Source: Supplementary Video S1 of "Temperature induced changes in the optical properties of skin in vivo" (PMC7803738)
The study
The authors measure how the ear skin of living, anaesthetised (ketamine-xylazine) albino BALB/c mice absorbs and scatters light at 25, 36 and 60 °C, and use reflectance confocal microscopy to look at tissue structure.

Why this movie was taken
It shows the ear at 25 °C, the starting temperature, before heating. The file opens with a title card; the movie is then a single greyscale panel with a printed caption. There is no dye or fluorescent marker: brightness is 830 nm laser light reflected by the tissue, so stronger reflectors look brighter. Imaging depth is about 100 µm; lateral and axial resolution are 1.5 and 5 µm. Field of view 750 × 560 µm. Overlaid arrows, as explained for the matching still figure: dashed, blood vessel wall; dotted, erythrocytes inside the vessel; solid, hair follicle. The background is dermal collagen. The frame interval and real duration are not stated, and no clock is visible in the frames shown.

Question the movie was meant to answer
What structures can be seen in the living ear skin at 25 °C, and what, if anything, changes or moves over time?

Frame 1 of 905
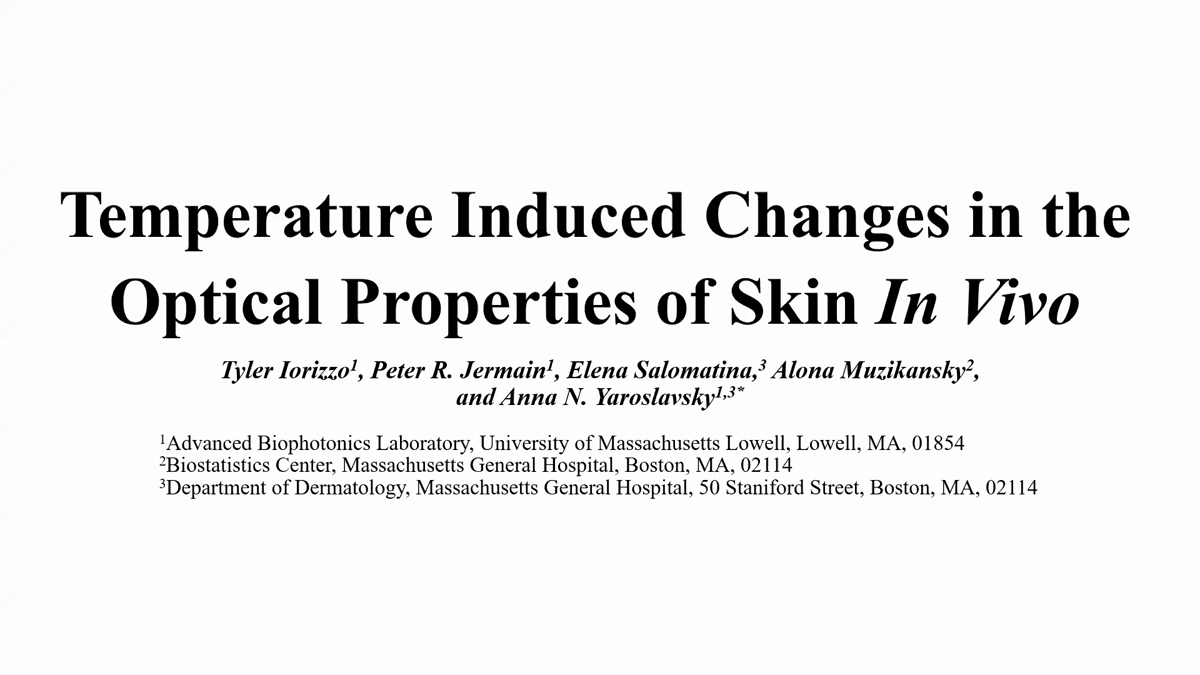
The ear skin of a living mouse is a thin, perfused tissue, and this experiment asks how its structure and blood supply set its optics before any heating. In mouse ear the epidermis is only a few cell layers thick, so an imaging depth of about 100 µm should lie in the dermis, where fibroblast-made collagen bundles support hair follicles and small vessels. Collagen fibres scatter light strongly because their refractive index differs from that of the watery matrix around them. Erythrocytes also scatter, and their haemoglobin absorbs; in an albino animal melanin contributes almost nothing. The heart drives these cells through the vessels, while smooth muscle in the arteriole walls adjusts flow, which in the ear also regulates heat loss. At 25 °C, well below core temperature, the ear vessels may be somewhat constricted, and ketamine-xylazine can further alter heart rate and vascular tone. Collagen should be intact here, whereas heating toward 60 °C is known to denature proteins and coagulate blood.

The tissue's present state cannot yet be judged, because this frame is only the paper's title card. The first evidence to look for is erythrocytes moving between stationary vessel walls, which would show that the skin is being perfused.

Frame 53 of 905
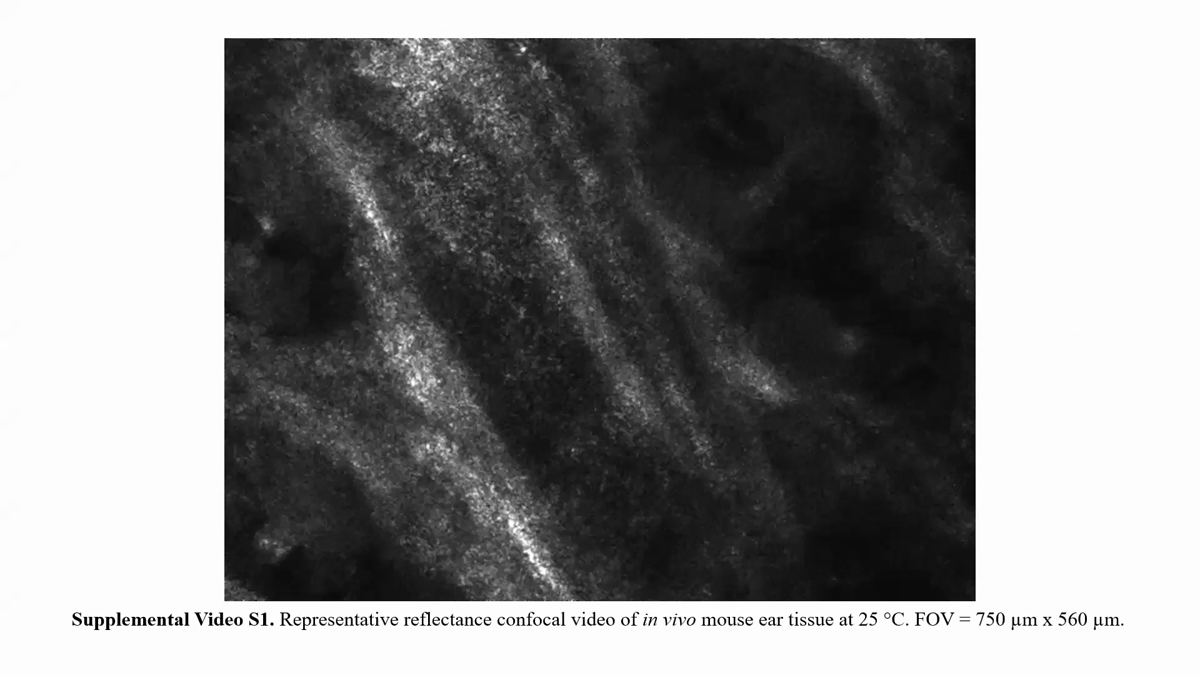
The ear dermis at 25 °C is organised around long, roughly parallel structures, most likely a vessel bundle embedded in collagen. Two strongly reflecting bands flank a darker, finely grained corridor about 100 µm or more across, which fits a vessel lumen between its walls. Vessel walls can reflect strongly because collagen and elastic fibres surround the endothelium and smooth muscle. A narrower dark strip runs alongside; mouse ear arteries and veins commonly travel in pairs, so the wide channel may be a vein and the narrow one its artery, though flow has not yet shown this.

The grains in the corridor may be erythrocytes scattering light from their curved surfaces, but laser speckle could look similar. Collagen probably gives the diffuse signal outside, while the dark rounded areas could be hair follicles or tissue outside the thin focal plane. This first view of the tissue cannot show perfusion; grains that travel or change while the walls stay put would.

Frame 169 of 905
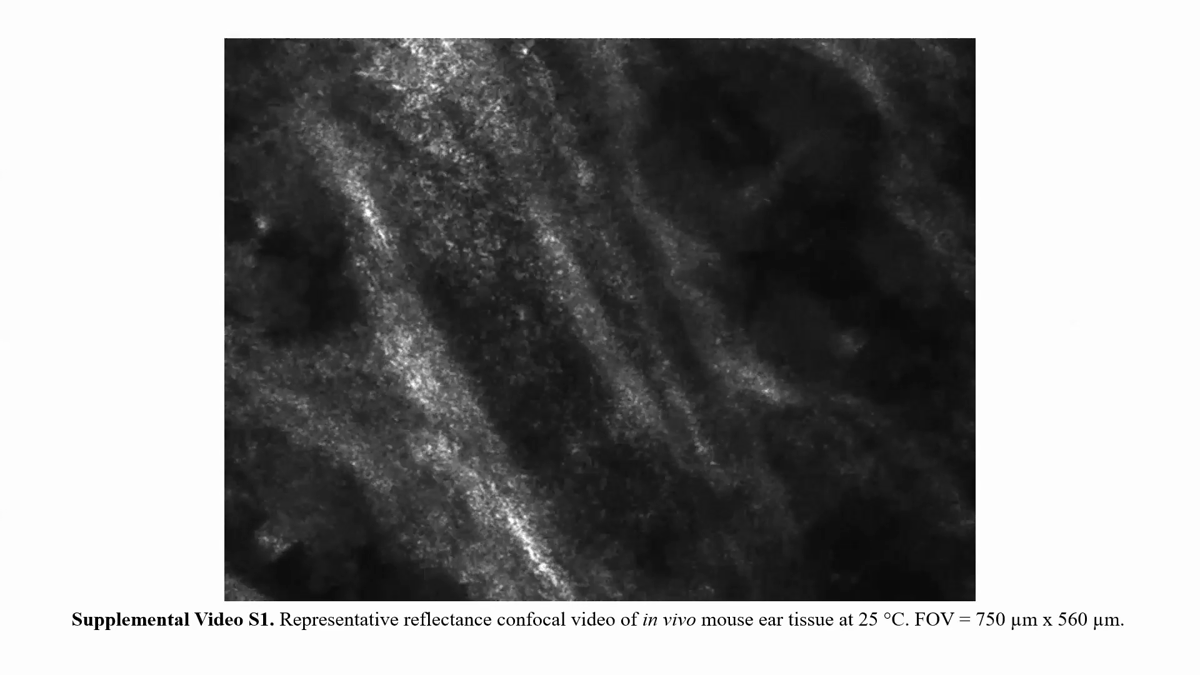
The wide vessel is probably carrying blood, and the best evidence lies in its darker middle and lower lumen. There the faint grains are replaced almost completely from one view to the next, while equally faint dermis far from the vessel keeps its texture, so weak signal alone does not explain the change. Erythrocytes passing through a fixed focal plane would do this: each cell reflects light only while it crosses, whereas collagen and elastic fibres hold the wall in place. The same change in the texture of scattered light is what optical angiography uses to separate blood flow from static tissue (PMC9003003). The pattern is replaced so fully between views that no cell can be followed, so direction and speed stay unknown.

The coarse, bright grains of the upper lumen behave differently. Allowing for tissue shifts of a few micrometres, much of their arrangement persists, so this region is probably largely fixed collagen in the vessel's roof, with blood or speckle flickering over it. The vessel probably tilts through the thin focal plane, which would cut its roof here and sample blood further along.

The walls stay about 130 µm apart, with no visible constriction or dilation, and the surrounding dermis holds its structure.

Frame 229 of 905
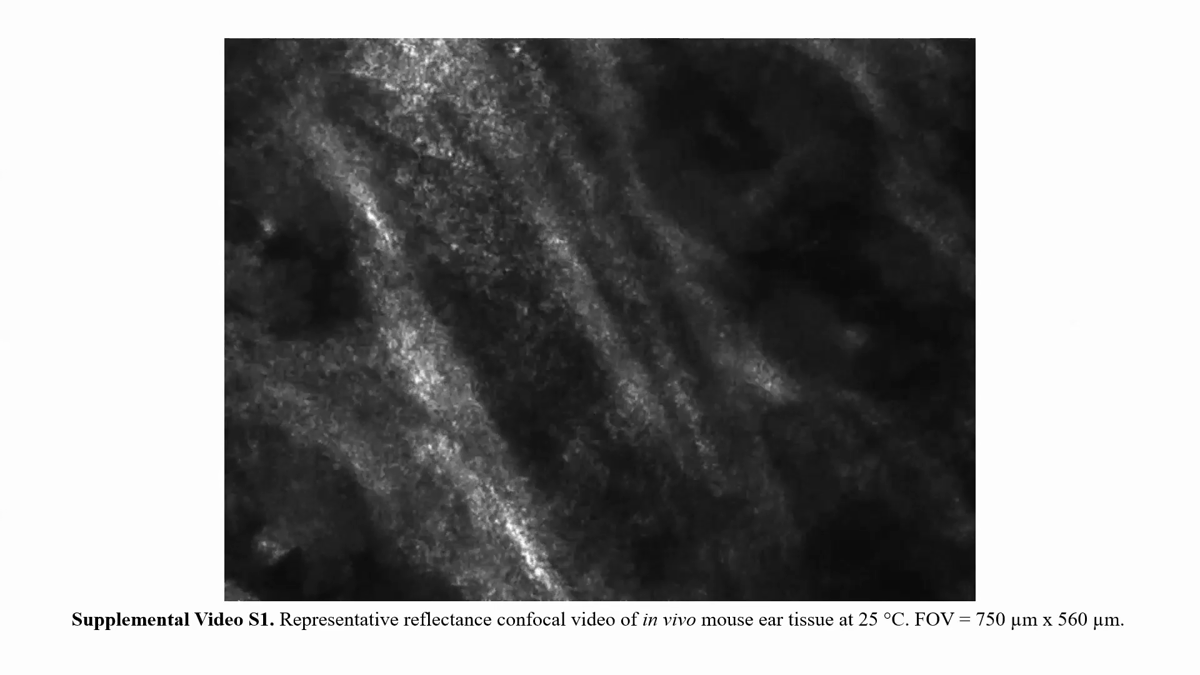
The vessel holds a steady state: scatterers in its darker middle and lower lumen, probably erythrocytes, keep being replaced while the tissue around them stays put. The faint grains there share almost no pattern from view to view, so the blood appears to be moving further than the spacing of the grains between views, which hides its direction and speed. The walls keep their bright stretches and spacing, so smooth muscle tone shows no visible change.

In the upper lumen, a bright, oblique cluster stays in the same place throughout, with a dark band beside it. It is more likely fixed tissue, perhaps collagen in the vessel's roof, where the tilted vessel meets the focal plane, and blood and wall probably overlap in this region.

From about frame 217 the views repeat those shown from frame 53 onward, grain for grain. Moving blood cannot rebuild an earlier pattern, so the recording has started over, and what follows is the same short episode shown again. The dark rounded areas, possibly follicles, and the surrounding dermis are unchanged, as expected for unheated collagen.

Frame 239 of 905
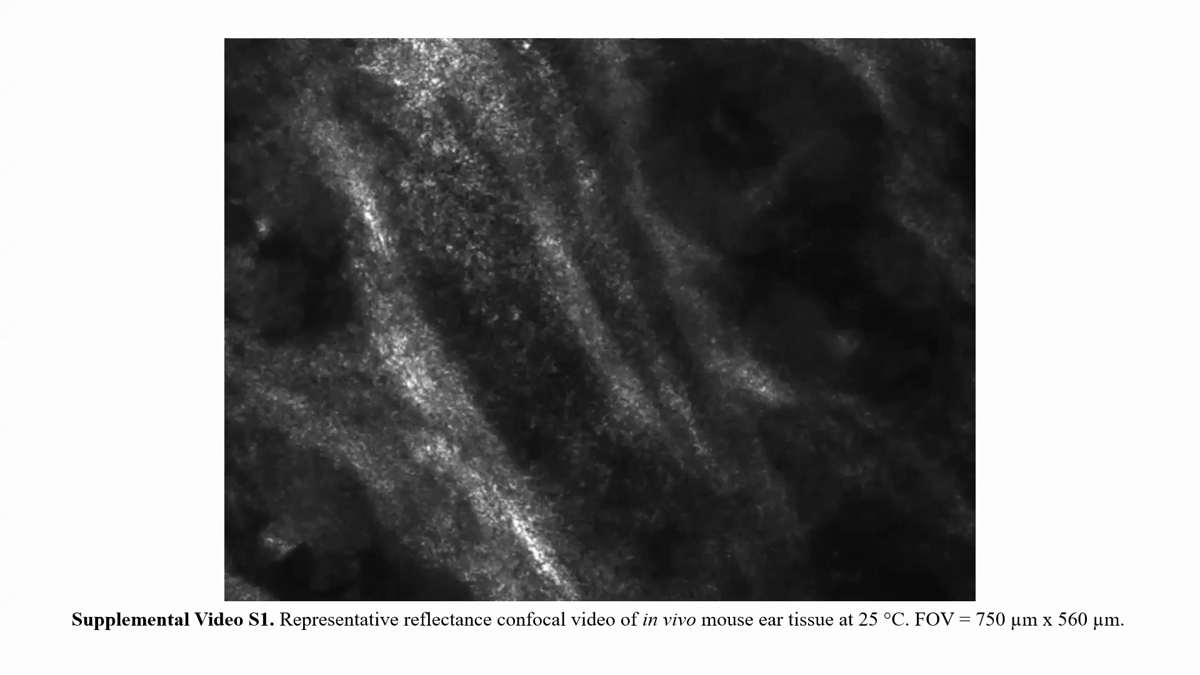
The ear tissue is making a small movement while blood probably keeps passing through the wide vessel. At mid-vessel level the walls and neighbouring tissue shift together by roughly 10 µm, while the roof and the lower end shift by a similar amount the other way. Since both walls at one level move together and their spacing is unchanged, the likeliest cause is the ear moving while the laser scans line by line, probably with a breath or pulse, and not smooth muscle changing the vessel's diameter.

In the darker middle and lower lumen the faint grains are replaced between views, which fits erythrocytes crossing the focal plane. The coarse grains of the upper lumen look sharper or more scattered as the tissue moves, but once that shift is allowed for most remain in place. The oblique cluster is still there too, so it remains better explained as fixed vessel roof.

This is not a new event: the recording has started over, so the same movement was shown between about frames 75 and 91. It therefore adds no second example of tissue motion or blood turnover.

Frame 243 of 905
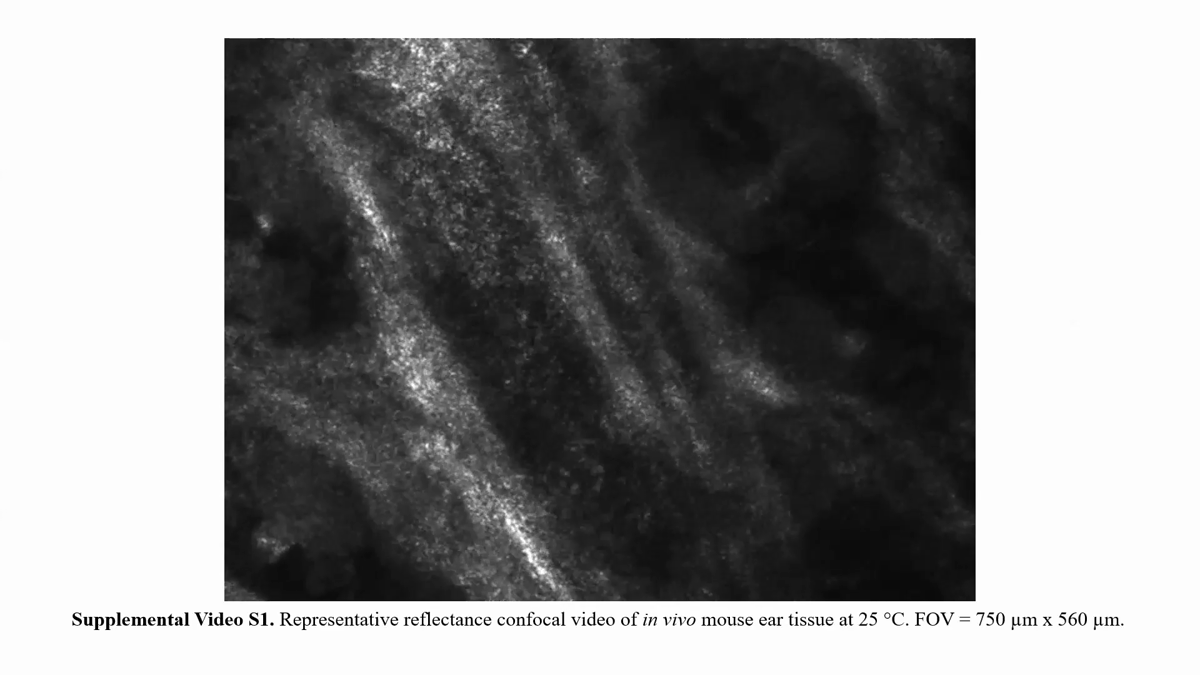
The ear tissue largely recovers from its small displacement, and blood probably keeps turning over in the wide vessel. The lower wall and the dermis beside it move back by roughly 7 µm, while tissue at mid-vessel level moves a similar distance the opposite way and the vessel roof shifts only a few micrometres. Neighbouring structures at one level move together, so tissue moving during the line-by-line scan, perhaps from a breath or pulse, explains this better than vasomotion. The spacing of the walls does not change.

Only two recorded views span this interval, the first held for several frames, so the stillness at its start says nothing about the blood. Between them the faint grains in the middle and lower lumen are replaced, which fits passing erythrocytes, whereas most coarse grains in the upper lumen keep their arrangement, as fixed roof tissue would.

These views were shown before, around frames 87 to 95, so they repeat an earlier recovery. The collagen pattern stays recognisable, with no visible sign of damage.

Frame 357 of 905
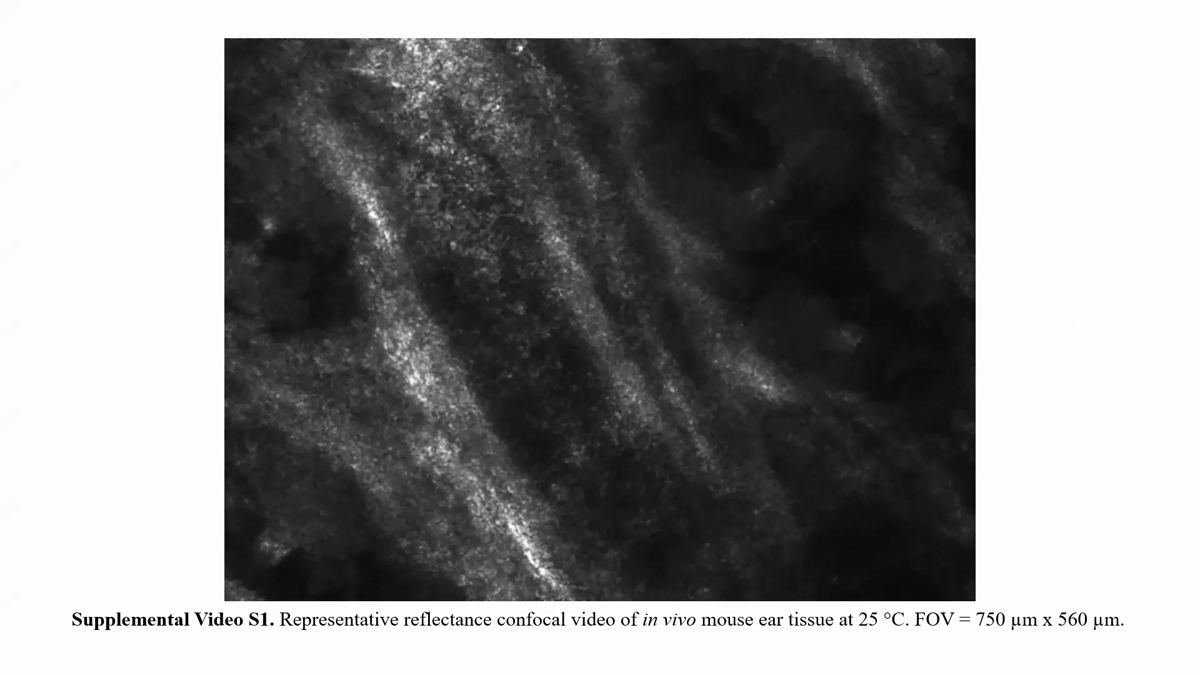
The wide vessel probably stays perfused at a steady state, with blood continually renewing the scatterers in its darker middle and lower lumen. The faint grains there match no better in neighbouring views than in views far apart, so the population is already renewed from one view to the next. Walls and equally faint dermis keep their texture through the same small shifts, so tissue motion, speckle or noise alone is a poorer explanation than erythrocytes crossing the focal plane. The upper lumen is mixed: most of its coarse grains persist, as vessel roof would, with partial renewal over them.

The strongest renewal fills a strip about 60 to 85 µm wide lying against the lower wall, so blood may reach the focal plane only in that part of the roughly 130 µm channel.

The narrow dark channel alongside, just outside the upper wall, also renews its texture more than the tissue on either side. It may therefore be a second, smaller perfused vessel, though this does not show whether it is an artery.

These views repeat those of frames 93 to 211. The displacements come and go without drift, the wall spacing is constant, and the collagen and possible follicles are unchanged.

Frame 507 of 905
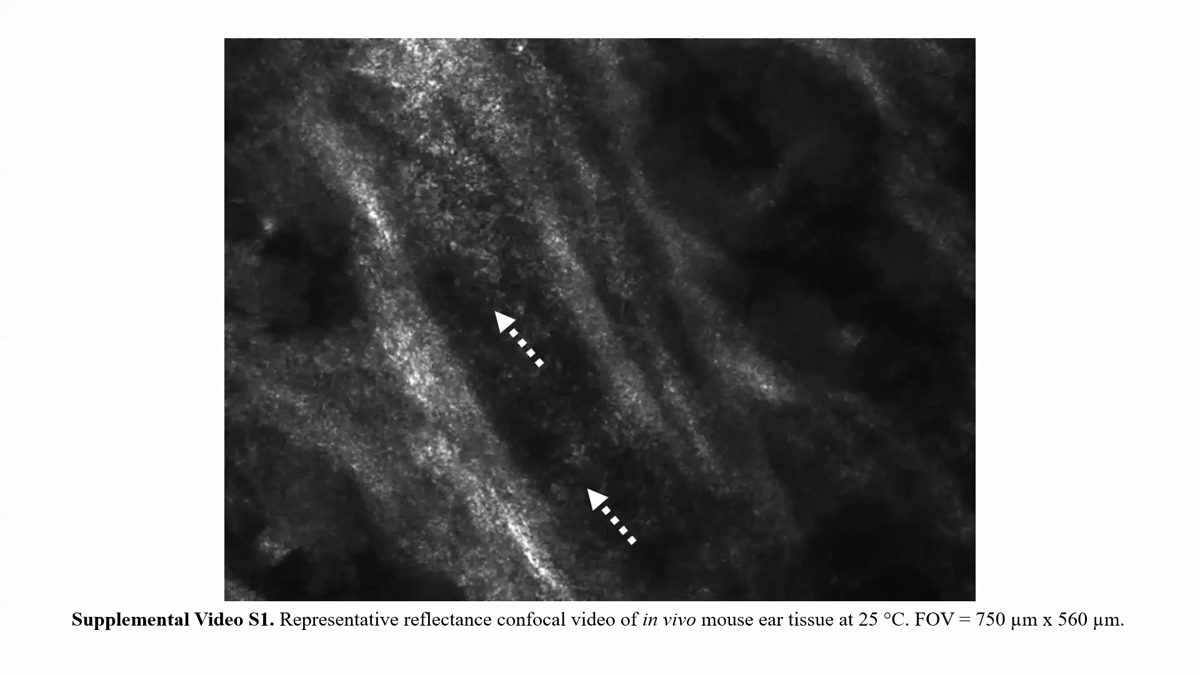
The wide channel is now marked by the authors as a blood vessel containing erythrocytes, which supports the reading built up from grain turnover. The dotted arrows end in the darker middle and lower lumen, exactly where the faint grains are replaced from view to view, and not in the coarse upper texture that mostly stays fixed. This fits my guess that the darker stretch is blood from which less light returns, through scattering by overlying tissue and cells and perhaps some haemoglobin absorption.

The tissue shows no new behaviour here. The lumen grains, walls and collagen match the view at frame 357 almost exactly because the recorded sequence has run through once more and reached the same image again. The matching grains are therefore not evidence that blood has stopped, nor that the picture was paused: in between, the lumen renews as before.

The arrows identify cells and should not be read as flow direction. Flow speed, and whether the narrow channel is an artery, remain open.

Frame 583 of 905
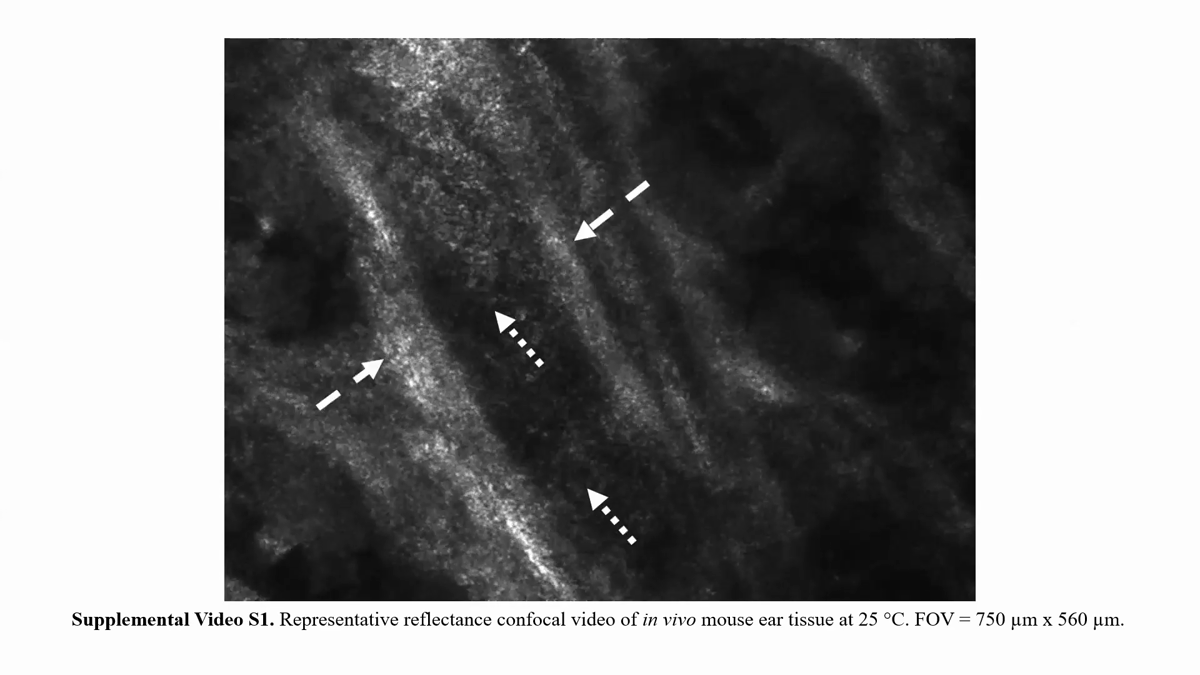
The authors now mark both bands as the vessel's walls, which confirms the boundaries I inferred. They lie roughly 130 µm apart and keep that spacing to within about a micrometre or two through the tissue's small shifts, so the vessel neither constricts nor dilates. Each band is several tens of micrometres thick, probably too thick for endothelium and smooth muscle alone in a vessel this size. Collagen of the outer coat and neighbouring dermis probably contributes, and cutting a curved wall obliquely would widen it further.

Blood still appears to be moving between them: faint grains in the middle and lower lumen are replaced in every view, most strongly in a strip next to the lower wall. The dim zone beside the upper wall holds its texture better, so it may be obliquely cut wall, and the blood seen in this plane narrower than the marked channel. These views repeat ones shown earlier, so they strengthen the reading only by adding the authors' labels.

The narrow dark channel lies outside the marked wall. Its renewing texture makes a small vessel likely, but not specifically the paired artery.

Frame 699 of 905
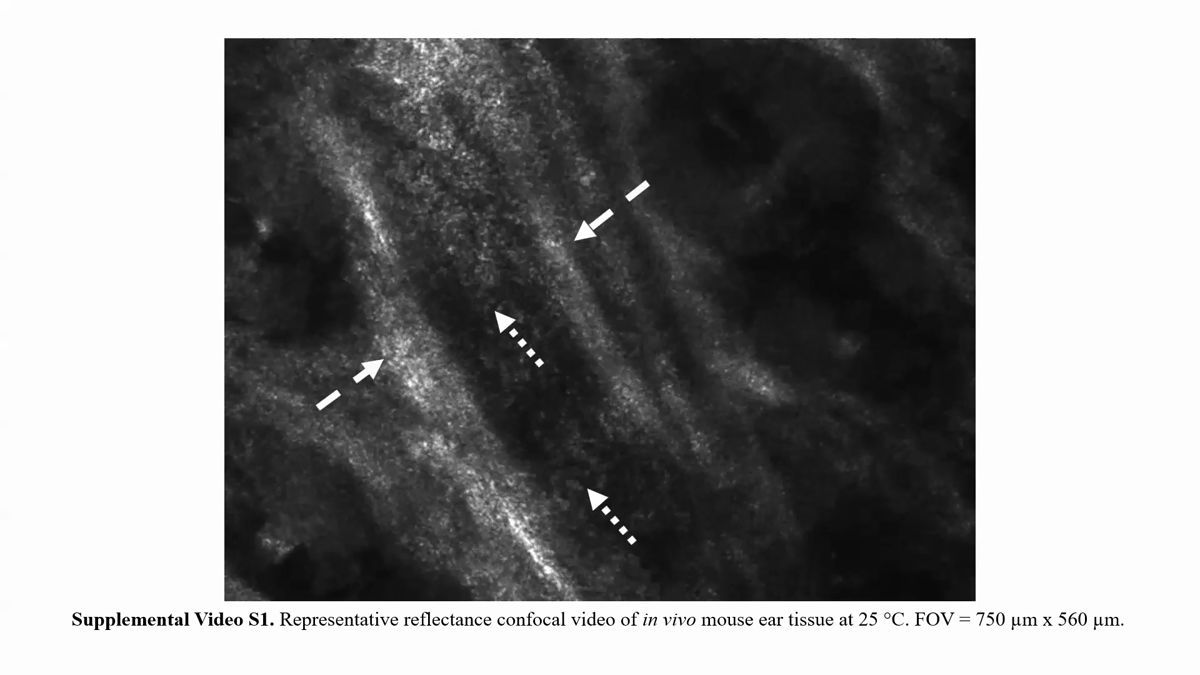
The wide vessel stays in the same perfused state, with no new event. Faint grains in its darker middle and lower lumen are replaced in each view while the marked walls hold their bright stretches and spacing, which still fits erythrocytes passing through the focal plane. The coarse grains of the upper lumen flicker but mostly return to the same places, as expected if fixed vessel roof lies there. No cell can be followed to give direction or speed.

Just outside the upper wall, a small bright spot strengthens, fades and returns in roughly the same place. It lies on the edge of the narrow channel whose texture also renews, so it could be fixed tissue moving slightly through the 5 µm optical section, or reflections from cells passing in a small vessel; this interval cannot separate the two.

The sequence has been shown several times by now, so the repetition of these changes is not a rhythm of the animal. The unheated collagen shows no lasting change.

